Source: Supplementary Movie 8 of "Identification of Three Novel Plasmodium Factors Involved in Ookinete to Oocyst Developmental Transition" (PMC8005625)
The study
The authors disrupt three little-known genes in the rodent malaria parasite Plasmodium berghei, one of them PIMMS22, and test what they do while the parasite develops in the mosquito. The ookinete is the crescent-shaped stage that forms from the zygote in the mosquito midgut.

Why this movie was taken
It belongs to the ookinete motility assay, which compares knockout lines with the parental line c507. This one should show Δc22 (PIMMS22 knockout, made in c507). A 24 h in vitro ookinete culture was mixed with Matrigel on a slide, left to set for 30 min at room temperature and filmed on a Leica DMR microscope. Single greyscale transmitted-light panel; no marker colour is shown, although c507 carries GFP. 121 frames. Timing is unsure: the methods give one frame every 5 s for 10 min, the movie legend 20 frames per second for 2 min. No clock or scale bar is visible. The line is taken from the file number, as the frames carry no label.

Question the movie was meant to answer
Do Δc22 ookinetes move in Matrigel, and if so, how and how fast?

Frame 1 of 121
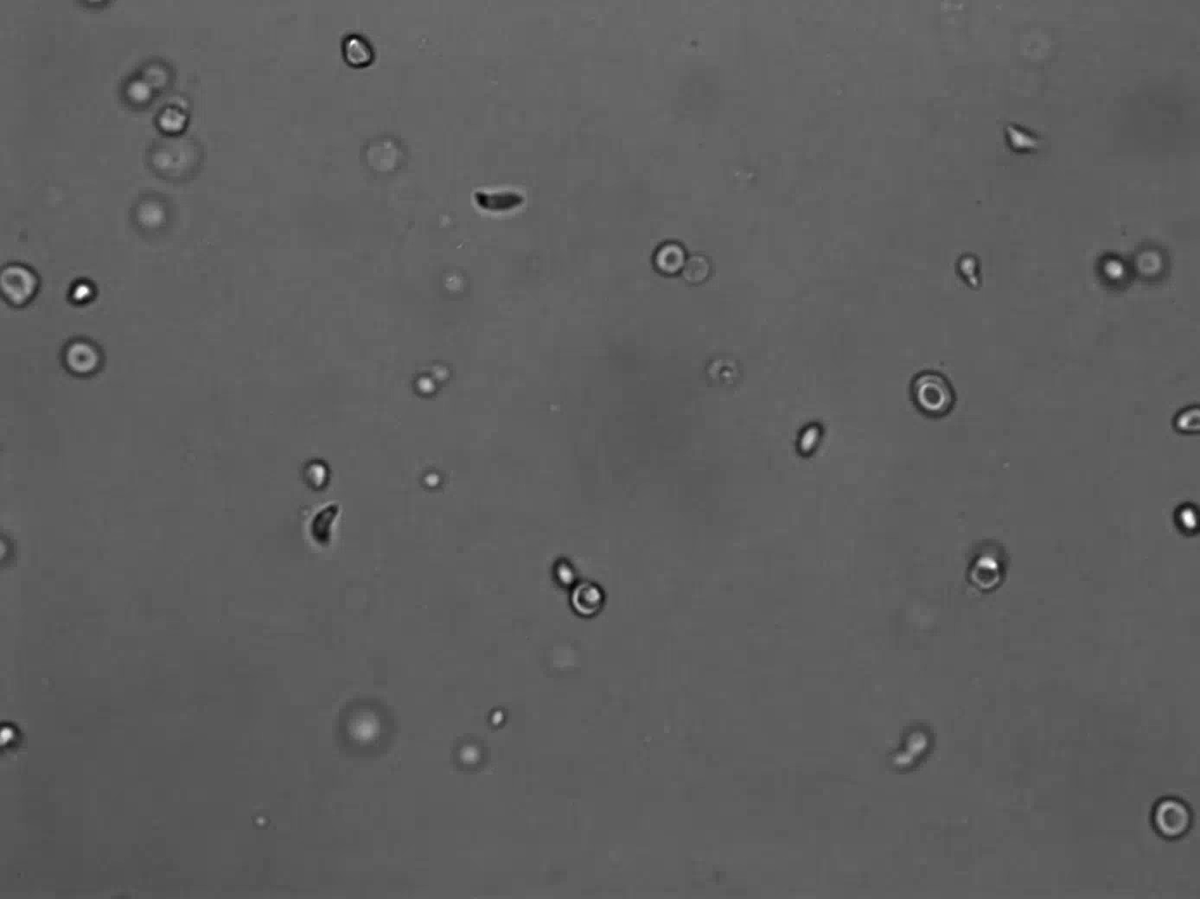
Ookinetes, the motile, invasive stage that must cross the mosquito midgut wall, are embedded here in a gel standing in for tissue they would have to push through. Two cells fit the type: slender, dark, curved bodies tapering at the ends, one lying alone and the other beside a small rounded cell. The many rounder cells are probably red blood cells and unconverted or round sexual-stage parasites carried over from the culture; their identity cannot be settled without a marker. Their spread in and out of focus shows that the gel holds cells at several depths, so an ookinete could also glide out of focus.

In other work, ookinetes glide without cilia or a change of shape: micronemes at the apical end release adhesins such as CTRP, and actin and myosin A beneath the plasma membrane drive them rearward, pushing the cell forward. Subpellicular microtubules support the crescent shape and probably the corkscrew path.

The test is whether parasites lacking PIMMS22 still assemble and run this machinery. Both cells have acquired the elongated ookinete form, so loss of the gene, if this is Δc22, has not blocked shaping in them. One frame cannot show whether they move, nor which end leads.

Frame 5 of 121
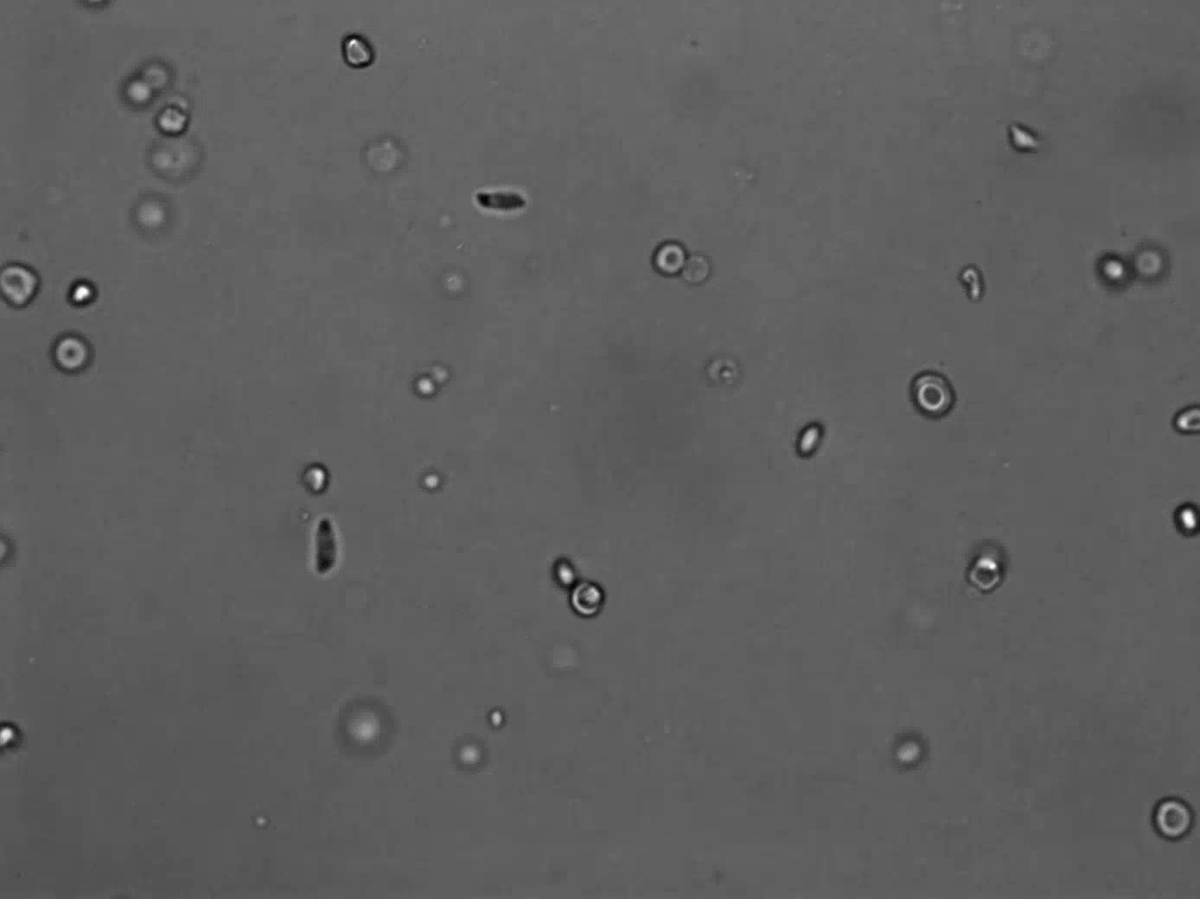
The ookinete beside the small rounded cell is gliding: it advances about 35–40% of a body length, lengthwise and away from that cell, while most neighbours stay put, which argues against drift of the gel. The leading end is therefore probably apical. As it advances, the bent, short-looking body becomes long and nearly straight. The crescent is probably rolling and tilting, as expected of corkscrew gliding, because the microtubule-braced pellicle should resist real stretching.

If frames are 5 s apart and the body is about 10–12 µm long, this is roughly 11–14 µm/min, no slower than ookinetes in other work (about 10 µm/min in Matrigel, PMC4286792). If this is Δc22, this cell can run its gliding motor without PIMMS22. The lone ookinete barely advances but looks straighter, perhaps from slow rolling.

A small hooked cell with one narrow end also advances, that end leading, by about a fifth of an ookinete length, so it may be motile itself. A rounded cell near the field's edge shifts alone, and a two-lobed, out-of-focus body shortens to a single spot, as a longer cell would if it turned end-on.

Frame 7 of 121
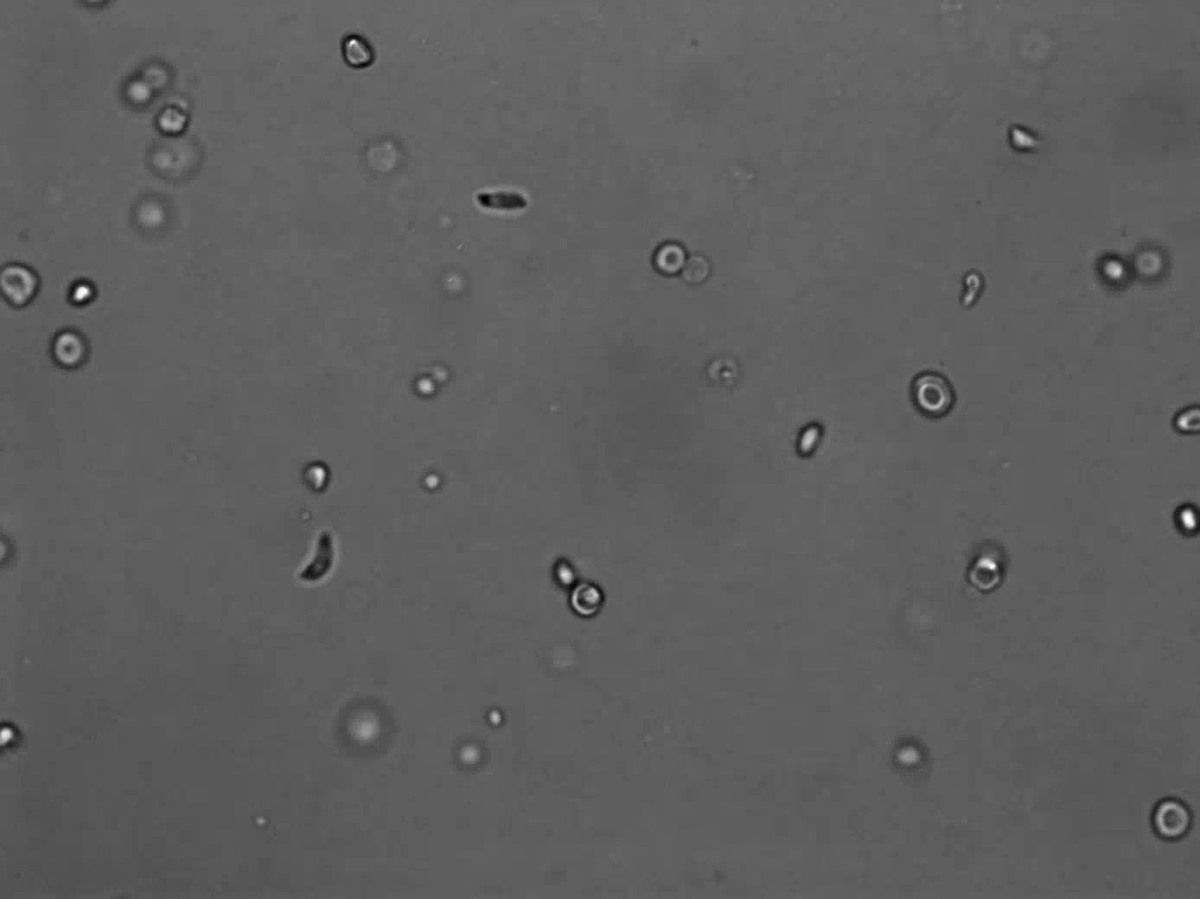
The gliding ookinete keeps advancing and its crescent swings back into view with the concave side reversed from the first frame. Its trailing end pulls farther from the small rounded cell, which stays put, while its leading end turns to the new concave side and the nearly straight body becomes curved again. This supports the earlier reading of roll: a fixed, bent cell turning half a turn about its long axis would look straight edge-on and then curved the other way, and a corkscrew path would also swing its tip sideways. Active bending of the front end is still possible, since a single focal plane cannot separate the two.

The cell gains roughly a quarter of a body length in only two frame steps, about 16–19 µm/min at 5 s per frame, so it has sped up. The gliding motor is running on rather than stopping after a single burst.

The lone ookinete scarcely moves, so activity differs between the two cells. The small hooked cell keeps advancing at a similar pace to before, and the rounded cell near the edge still creeps without a visible cause.

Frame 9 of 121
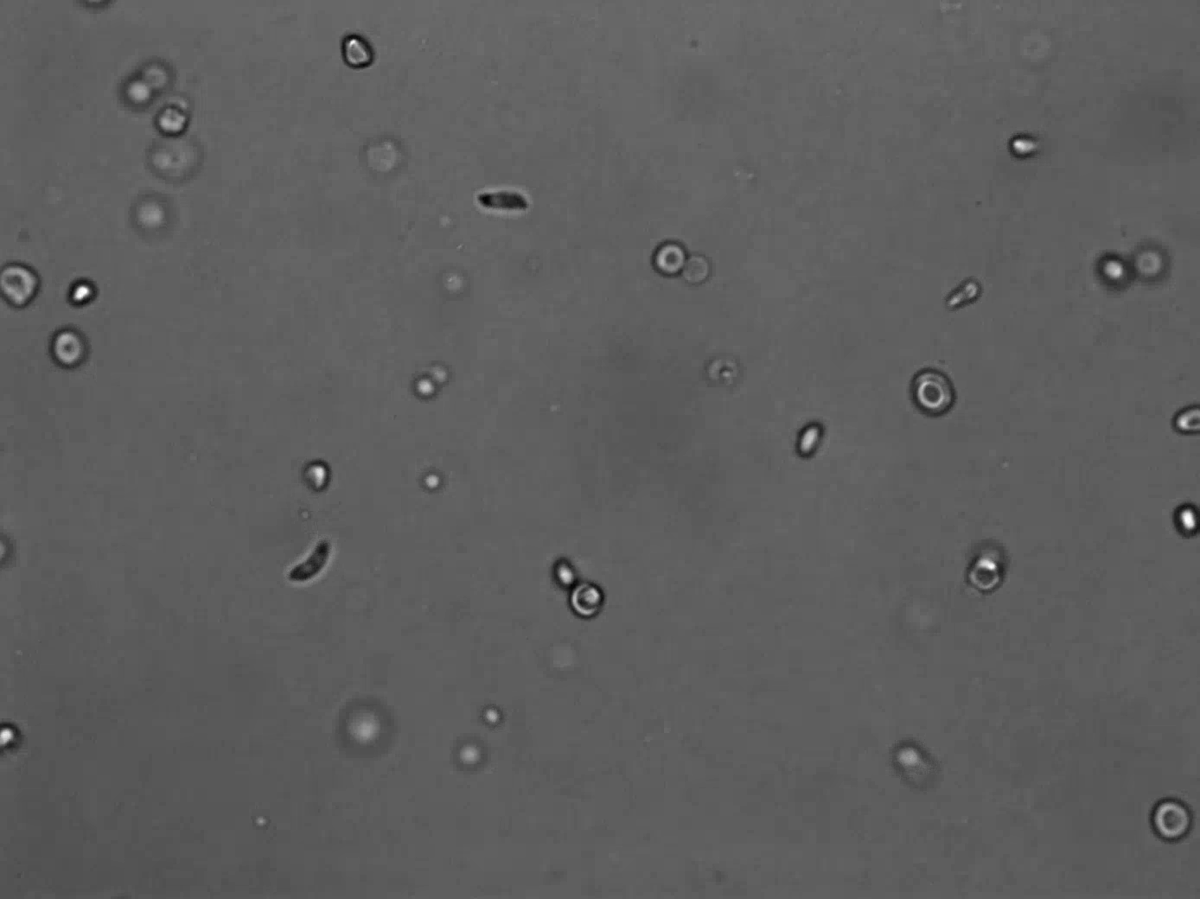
The gliding ookinete is now steering along an arc toward its concave side. Its leading end advances by about a fifth of a body length, while its trailing end follows and leaves the small rounded cell farther behind, so the body's axis swings from steep to diagonal. The crescent stays in view throughout. That need not mean that roll has stopped, because a bent body passing through its face-on phase looks much the same for a few seconds. Progress is similar in both frame steps; at 5 s per frame it is roughly 8–13 µm/min, slower than in the last interval, so thrust varies but the motor keeps working through the turn.

The lone ookinete has not moved noticeably.

The small hooked cell swings around and straightens while still advancing narrow end first, so it is probably moving under its own power. A cell near the field's edge abruptly foreshortens and turns, more like tumbling than gliding. The out-of-focus body shows a second lobe again, but on the other side of the first and at a different focus, which fits one elongated cell pivoting through its end-on view better than a pair separating.

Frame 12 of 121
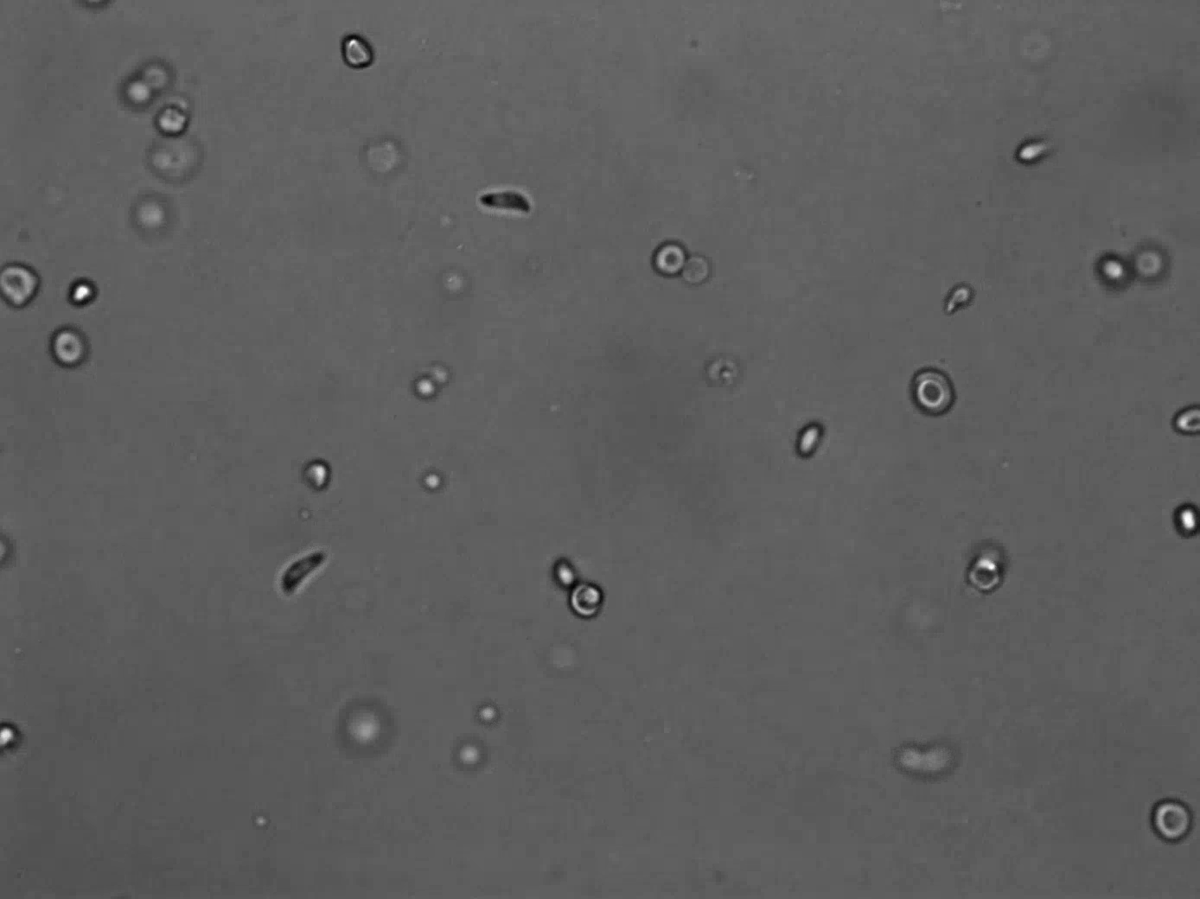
The gliding ookinete has probably rolled about half a turn around its long axis again. Its crescent flattens to nearly straight, then reappears with the concave side reversed, while the leading end, first aimed sideways, swings toward the new concave side. A fixed, bent body rolling edge-on and then face-on would do this. Active bending would have to carry the microtubule-braced pellicle through to the opposite curvature, so it now seems less likely. This is the second reversal, about 30 s after the first at 5 s per frame.

The cell advances about a quarter of a body length, or roughly 10–12 µm/min at 5 s per frame, so roll and thrust continue together. If this is Δc22, neither needs PIMMS22 in this cell.

The lone ookinete shifts only slightly and shows a clearer bend, now toward the opposite side from the start, perhaps from slow roll. The blurred two-lobed body swings round to lie crosswise. It is about ookinete length, so it could be an out-of-focus ookinete rather than a passive pair; focus cannot settle this.

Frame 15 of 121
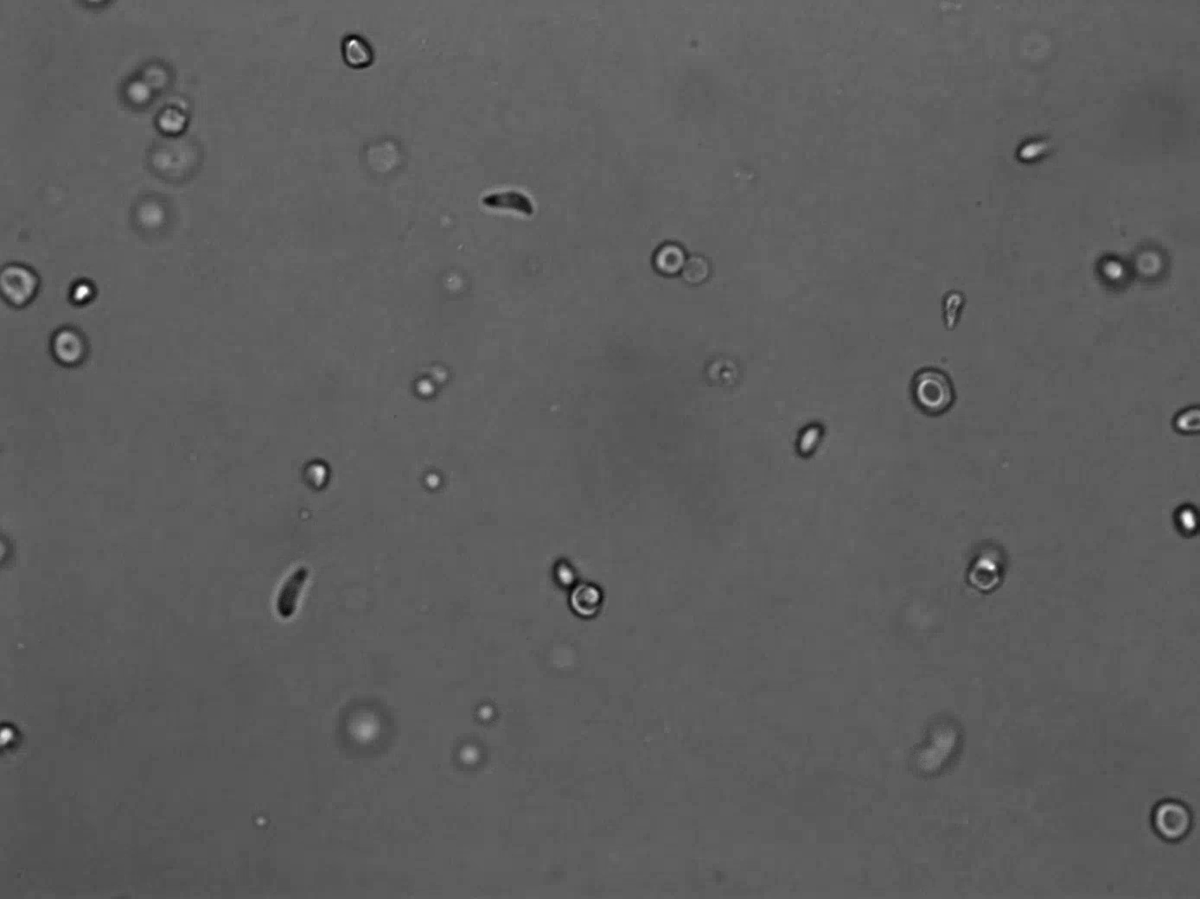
The gliding ookinete continues along its arc, turning a further 20–25° toward its concave side. Both ends advance about 0.4 of a body length, so at 5 s per frame this is roughly 15–19 µm/min, somewhat faster than in the last interval. The crescent first bends more sharply, then looks nearly straight, probably as the rigid body rolls edge-on again. Rolling and steering therefore still accompany steady thrust.

The blurred body turns progressively from crosswise to steep as one continuous, curved form and shifts position. That favours an out-of-focus ookinete over a tumbling pair, so it may be a second active parasite.

The small hooked cell moves with its narrow end leading and straightens, as it has since the start. A bulb with a tapered end fits a retort, an incompletely transformed ookinete, though its identity is unproven.

The lone ookinete creeps only a few percent of its length, with a slightly clearer bend, so motility still varies between cells.

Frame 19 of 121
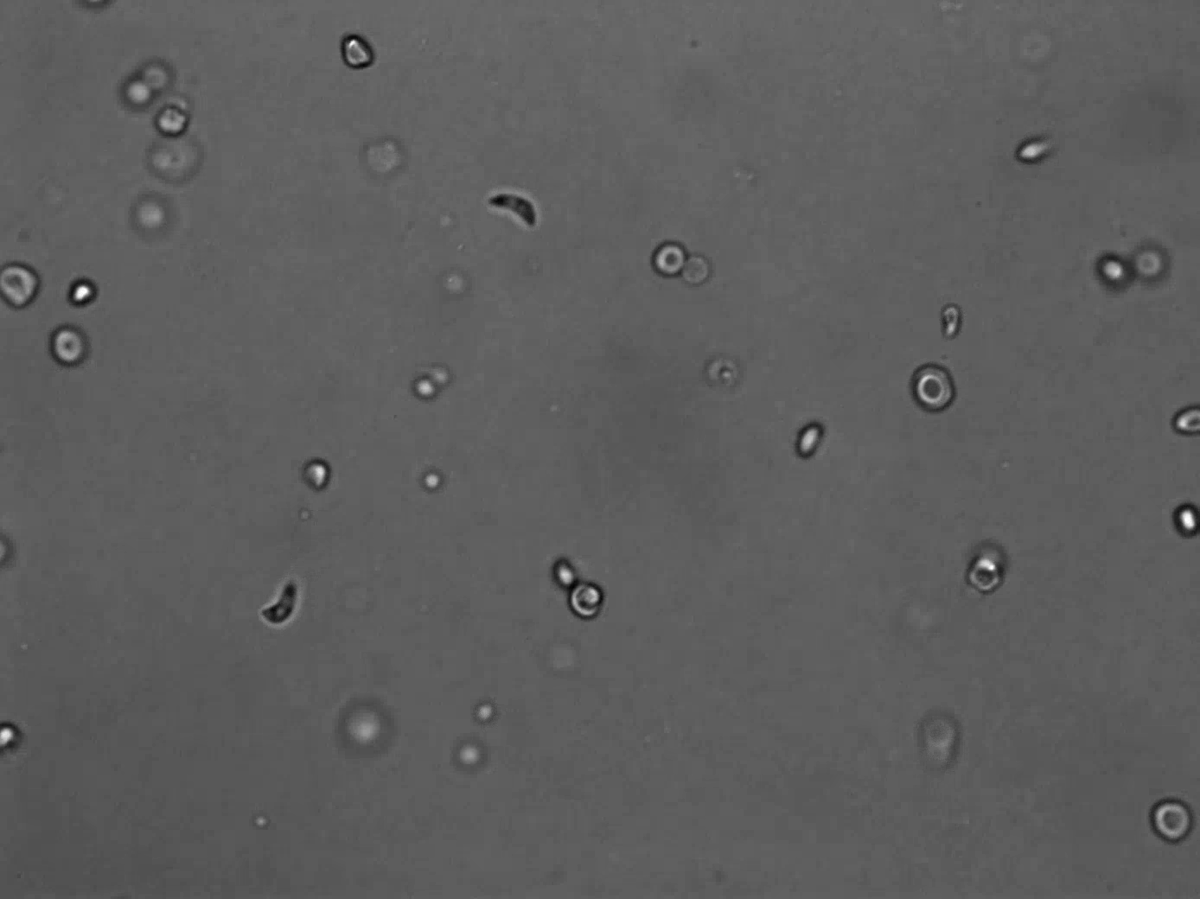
The gliding ookinete completes another probable half-roll and turns more tightly. From a nearly straight profile it swings its leading end sideways into a strong crescent whose concave side is opposite to that of the last crescent, while its trailing end follows by about 0.4 of a body length. At 5 s per frame that is roughly 12–14 µm/min, so thrust persists through the turn. The bend is sharp and the end-to-end length shorter, so some tilt in depth probably adds to the roll.

The lone ookinete is no longer simply idling: its front advances and turns steadily toward the concave side, its rear follows by about 0.15 of a body length, and its crescent deepens. This is probably slow gliding, so the difference between the two cells may be one of speed.

The retort-like cell keeps advancing narrow end first and looks shorter, probably tilting. A large rounded cell ahead of it has crept toward it by about 0.13 of an ookinete length, before any contact, while distant cells hold still. The parasite may be hauling the gel rearward as it pulls itself forward.

The blurred body fades and turns further, consistent with an active parasite moving in depth.

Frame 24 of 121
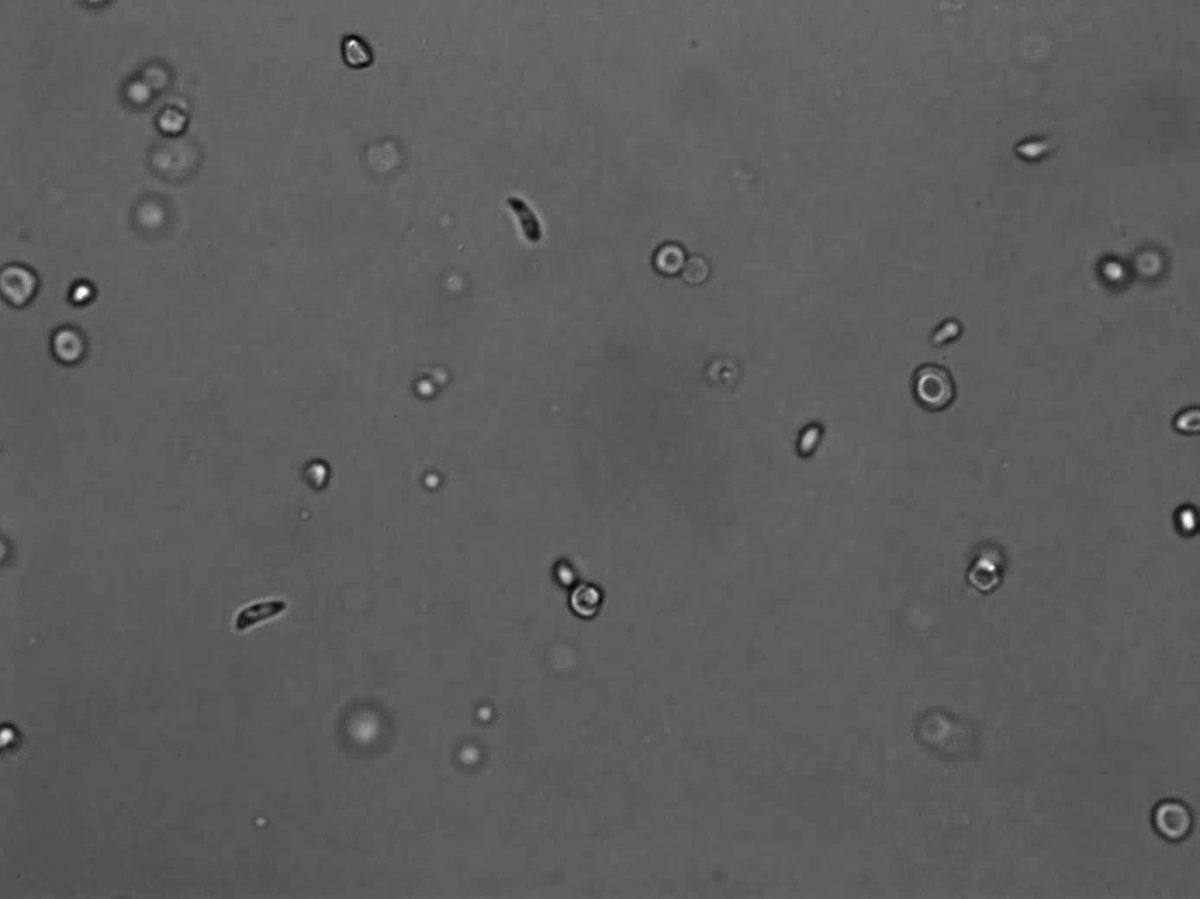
Both ookinetes are now plainly gliding. The faster one goes through another probable half-roll: its crescent uncurls to nearly straight, then bends the opposite way, with the leading end dipping toward the new concave side. Both ends advance about 0.4–0.5 of a body length, or roughly 11–14 µm/min at 5 s per frame. The bend has now reversed four times, every 30–35 s at that rate. So regular a rhythm favours a rigid bent body rolling about once a minute along a helical path over active flexing. In other work, wild-type ookinetes in Matrigel complete a helical loop in about 1.6 min (PMC4286792).

The lone ookinete has accelerated. Its front leads, its rear follows by 0.3–0.4 of a body length, and its axis swings about 30° as the crescent opens. Its earlier sluggishness was therefore probably a pause or slow adhesion turnover, not a missing motor. If this is Δc22, two cells can now glide without PIMMS22.

The retort-like cell foreshortens, then lengthens along a new diagonal, narrow end still leading. The blurred body also shrinks to a compact shape before extending crosswise, as though turning through depth.

